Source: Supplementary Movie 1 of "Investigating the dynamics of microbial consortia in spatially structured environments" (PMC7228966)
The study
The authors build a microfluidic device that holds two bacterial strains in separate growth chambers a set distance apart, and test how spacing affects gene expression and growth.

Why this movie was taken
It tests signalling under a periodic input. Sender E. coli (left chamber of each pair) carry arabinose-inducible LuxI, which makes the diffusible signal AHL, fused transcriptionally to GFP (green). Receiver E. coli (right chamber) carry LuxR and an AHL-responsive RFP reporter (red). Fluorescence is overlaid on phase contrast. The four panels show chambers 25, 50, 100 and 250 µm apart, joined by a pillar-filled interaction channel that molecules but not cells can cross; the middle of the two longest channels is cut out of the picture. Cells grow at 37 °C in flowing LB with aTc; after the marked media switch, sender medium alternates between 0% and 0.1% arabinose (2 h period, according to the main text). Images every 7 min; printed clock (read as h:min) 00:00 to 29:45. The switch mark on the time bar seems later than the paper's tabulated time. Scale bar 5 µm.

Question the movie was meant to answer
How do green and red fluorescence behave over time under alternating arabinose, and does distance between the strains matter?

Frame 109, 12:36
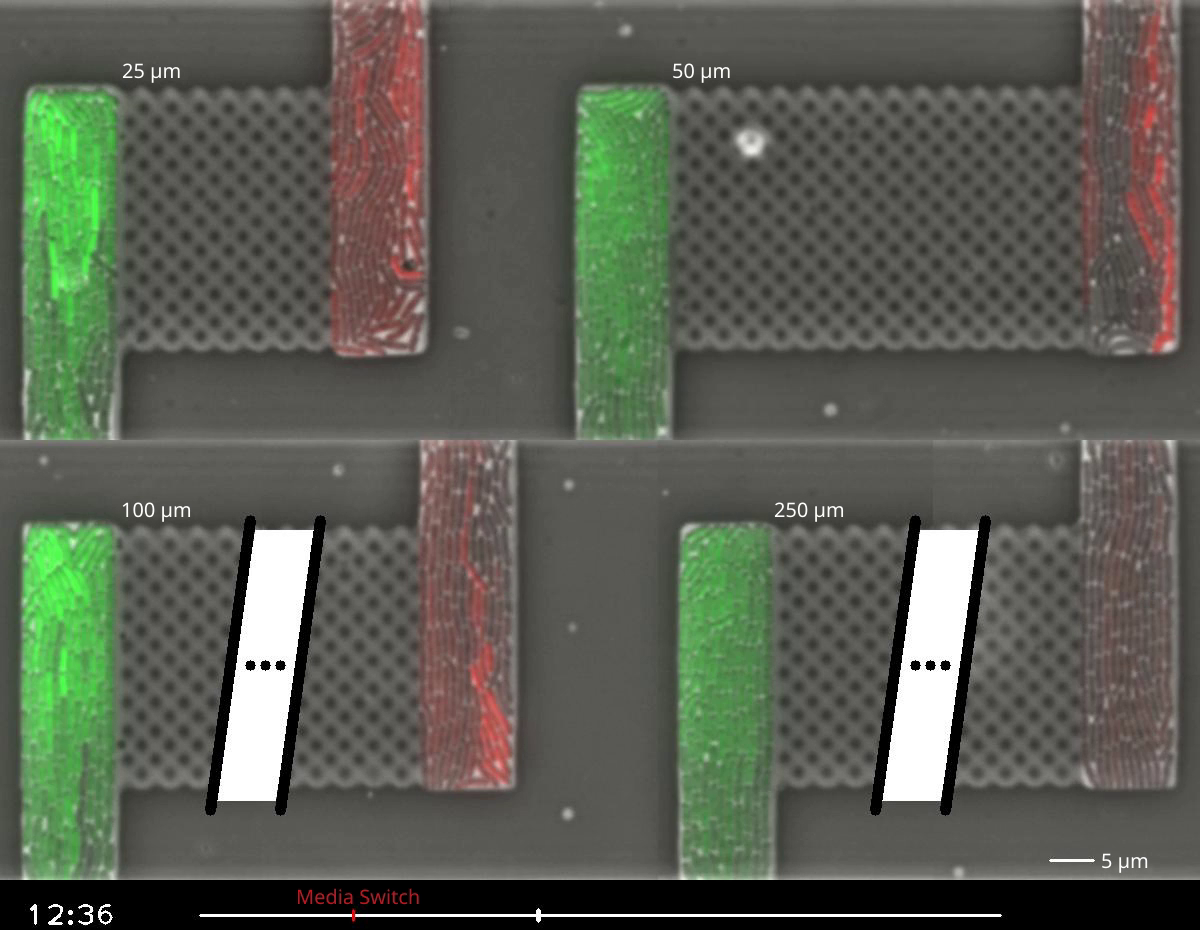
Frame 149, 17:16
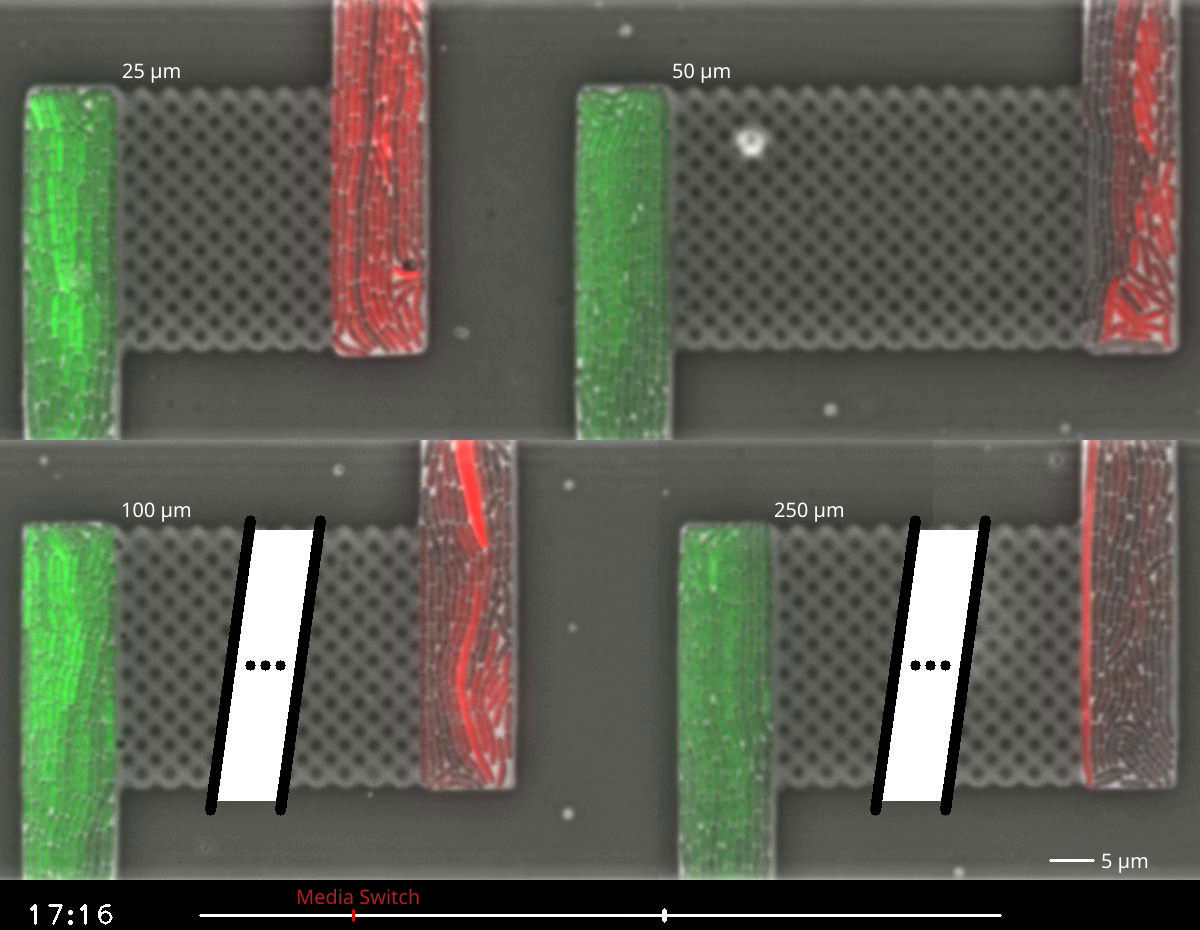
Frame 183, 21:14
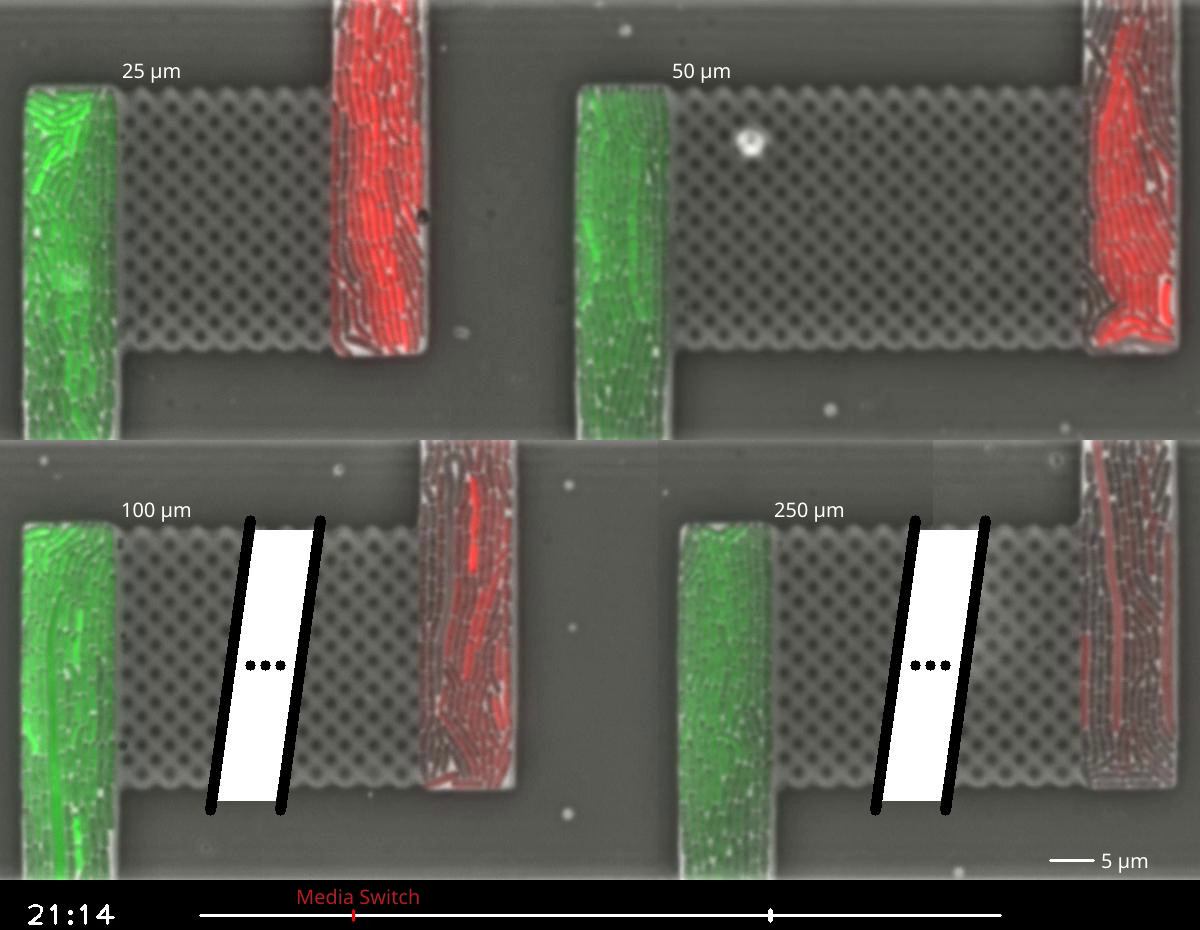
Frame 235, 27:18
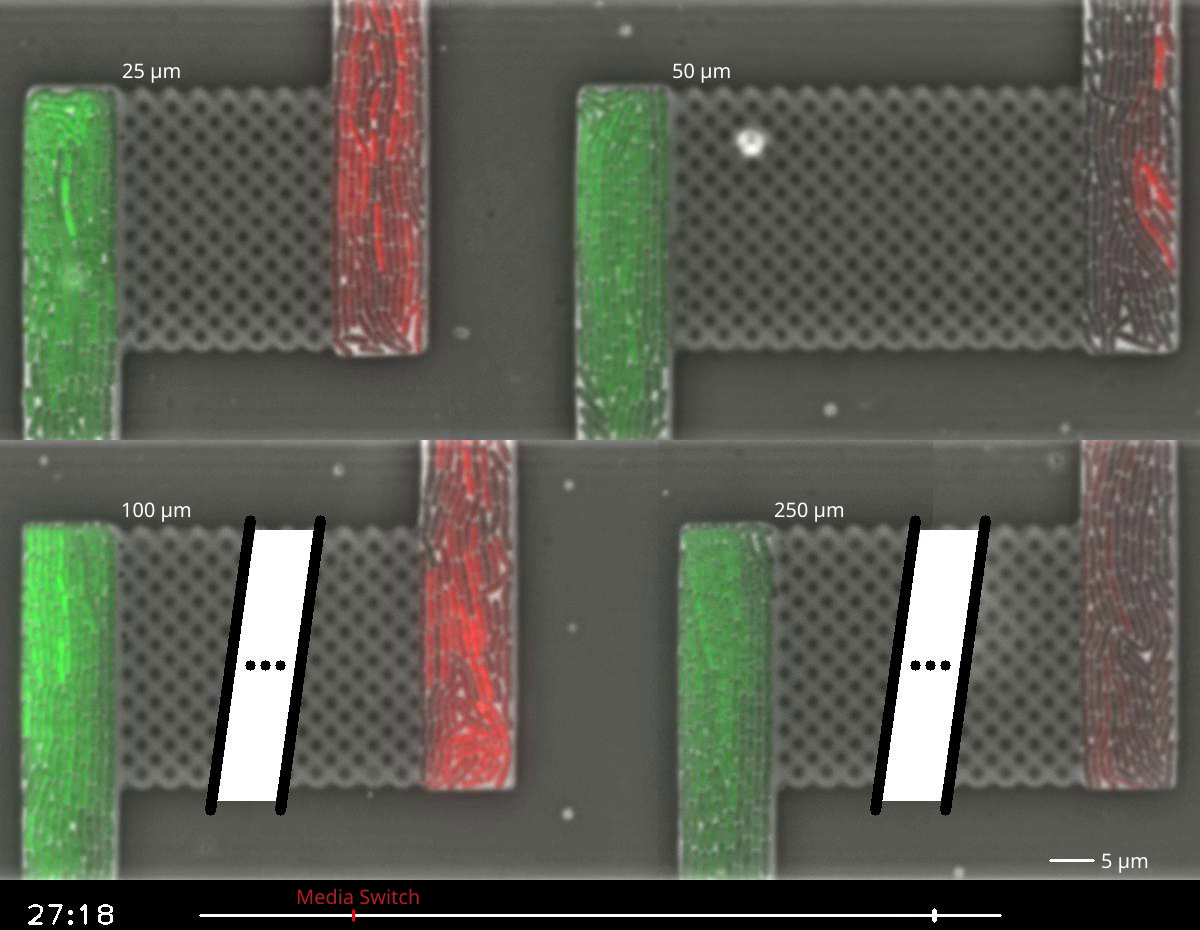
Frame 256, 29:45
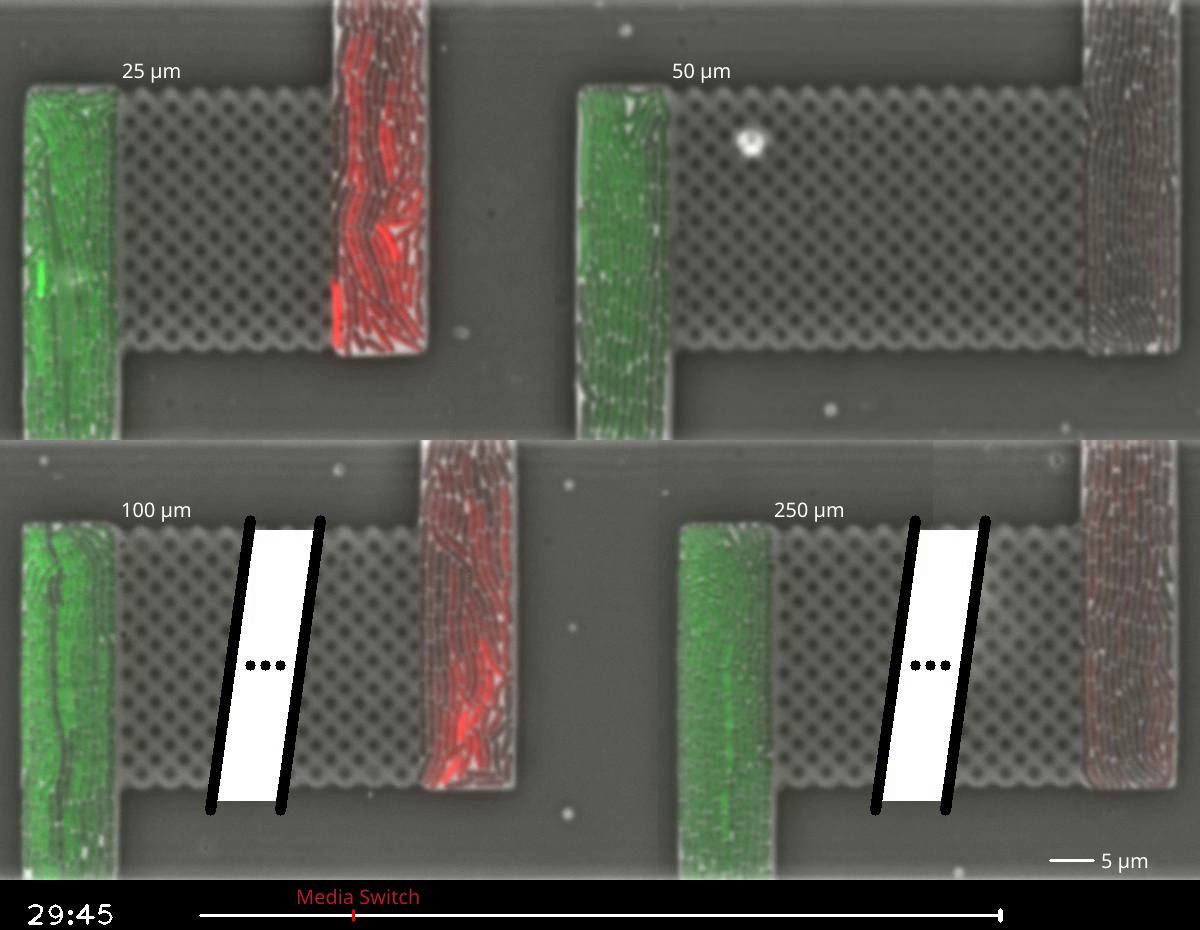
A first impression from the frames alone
Filaments reach very high RFP where neighbours barely respond, so cell state rather than AHL supply limits output. Seen: long undivided receivers at 100 µm, and one along the pillar wall at 250 µm, become far brighter than adjacent cells and stay bright through RFP troughs. At 250 µm the neighbours are only faintly labelled, yet the filament looks comparable to bright 25 µm cells. Adjacent cells should see nearly the same AHL, because small molecules equalise over a cell width quickly. Inference: the filaments have a different gain (extra plasmid copies, slower dilution, stress-altered expression) or make RFP without AHL. The 250 µm filament later separates and dims, which favours a reversible state over a fixed mutation.

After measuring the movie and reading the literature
Some slow-growing bacteria became very red
A few long or swollen receiver bacteria became far redder than their neighbours; all three whose growth could be measured grew more than three times more slowly, so poor dilution of the red protein probably contributes, but the cause was not tested and not every long cell was bright.

What could not be tested comes first. The movie has no constitutive reporter, plasmid or SOS label, or sender-free chamber, and I could not measure growth in dim long cells. The cause of the brightness is therefore inferred.

The bright cells are real. I tracked five receivers: one filament at 250 µm, three long cells at 100 µm and a fat cell at 50 µm. The 250 µm filament went from 28 to 158 display units in 98 min, while the median neighbour went from 13 to 9. It exceeded the 99th percentile of pixels in the 25 µm receiver chamber.

The first reader argued that neighbours share the same AHL, so cell state must differ. That is reasonable, and growth is one difference I could measure. Neighbours double in 33-36 min. All three bright cells with measurable growth are slower: about 125 and 175 min at 100 µm, over 200 min at 50 µm. Between two pulses the 250 µm filament fell only from 33 to 29, while neighbours fell from 25 to 11. Both rises timed frame by frame began during a sender GFP pulse.

Several results cut against a simple dilution story. With no dilution at all, the neighbours' median synthesis predicts a gain of 19-57 and the brightest neighbours 42-104; the observed gain is 129. Rises continued after GFP began to fall, so an AHL-driven rise needs a lag. Thickness, more copies of the ColE1 plasmid or stress-altered expression could fill the gap; the reader's 'different gain' stays open.

Length itself does not predict brightness. One long pale receiver at 100 µm was no brighter than its neighbours, a second long cell at 250 µm was only faintly red, a sender filament was dark, and Movie 2 shows a dark swollen body among bright cells. One sender filament was moderately GFP-bright, so the effect may not be specific to AHL sensing.

A reversible state is not supported. After the 250 µm filament came apart, the lower piece lost red at constant length, and a later pulse gave no second rise. The upper piece turned phase-pale, but the lower did not clearly do so, so death is a guess; bleaching and protein breakdown remain possible.

The paper attributes population RFP decay to growth dilution, averages over chambers, and ends its plot before this event. I did not view Supplementary Fig. 6 itself. Reporter build-up in slow-dividing bacteria is an established principle (abstracts), so this is a new example of a known kind: a caution that rare impaired cells can look like strong responders.

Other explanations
1. Higher gain per volume (plasmid copies, LuxR, SOS). For: shortfall of 1.2-7 times. Against: nearly closes if the brightest neighbours are the right comparison. Untested; 50% as an added contributor.
2. AHL-independent RFP. For: the 250 µm filament rose strongly at only one pulse, and rises outlast GFP. Against: 2 of 2 timed rises start on GFP pulses. No sender-free control; 15%.
3. Thickness, focus or overlay glow. For: the fat 100 µm filament is wide and phase-dark. Against: the 250 µm filament is about 10 px wide throughout frames 150-166 and changed fivefold in 14 frames. Sole cause under 5%; contributor likely.
4. Locally more AHL at the pillar wall. Against: the long dim cell near the pillars. About 3%.
5. Reversible state. Against: no re-induction, red lost at constant length. Not excluded, because death was not shown; about 12%.
6. Bleaching or protein breakdown causes the fade. Not excluded; the 50 µm cell stays clipped from frame 165 to about 219 but may keep making RFP.

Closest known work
Nearest opened: PMC7228966 (the source): population RFP decay attributed to dilution by growth; same principle and data. What is left is its single-cell consequence: five unusual bright receivers, one of them above the 99th percentile of 25 µm pixels.
Other opened: PMC3869158, E. coli losing GFP after osmotic rupture, some staying phase-dark, others becoming ghosts; resembles the ending but takes seconds or less, not about 2 h. PMC4557116, slow-growing cells in isogenic yeast cultures with DNA damage; no reporter build-up.
Abstract only: PMC8291646, slow-folding DsRed variant to mark slow-dividing bacteria; PMC2377270, GFP dilution as a division readout; PMC10899753, plasmid loss with filamentation and SOS. None combines filaments with an AHL receiver.

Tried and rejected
Total RFP per filament at 100 µm: rejected, because red clips and bright neighbours merge (frames 134-141 and 162-176). Blue channel as a clean death marker: rejected, the two pieces disagree. 'All filaments are bright': rejected. 'Dilution alone': falls short in every version of the model. Direct growth of the 250 µm filament: not measurable. Fragment lengths after frame 182 leave the box; wall-strip values after frame 176 no longer follow the filament; the fat-filament tracker jumps between cells before frame 125.

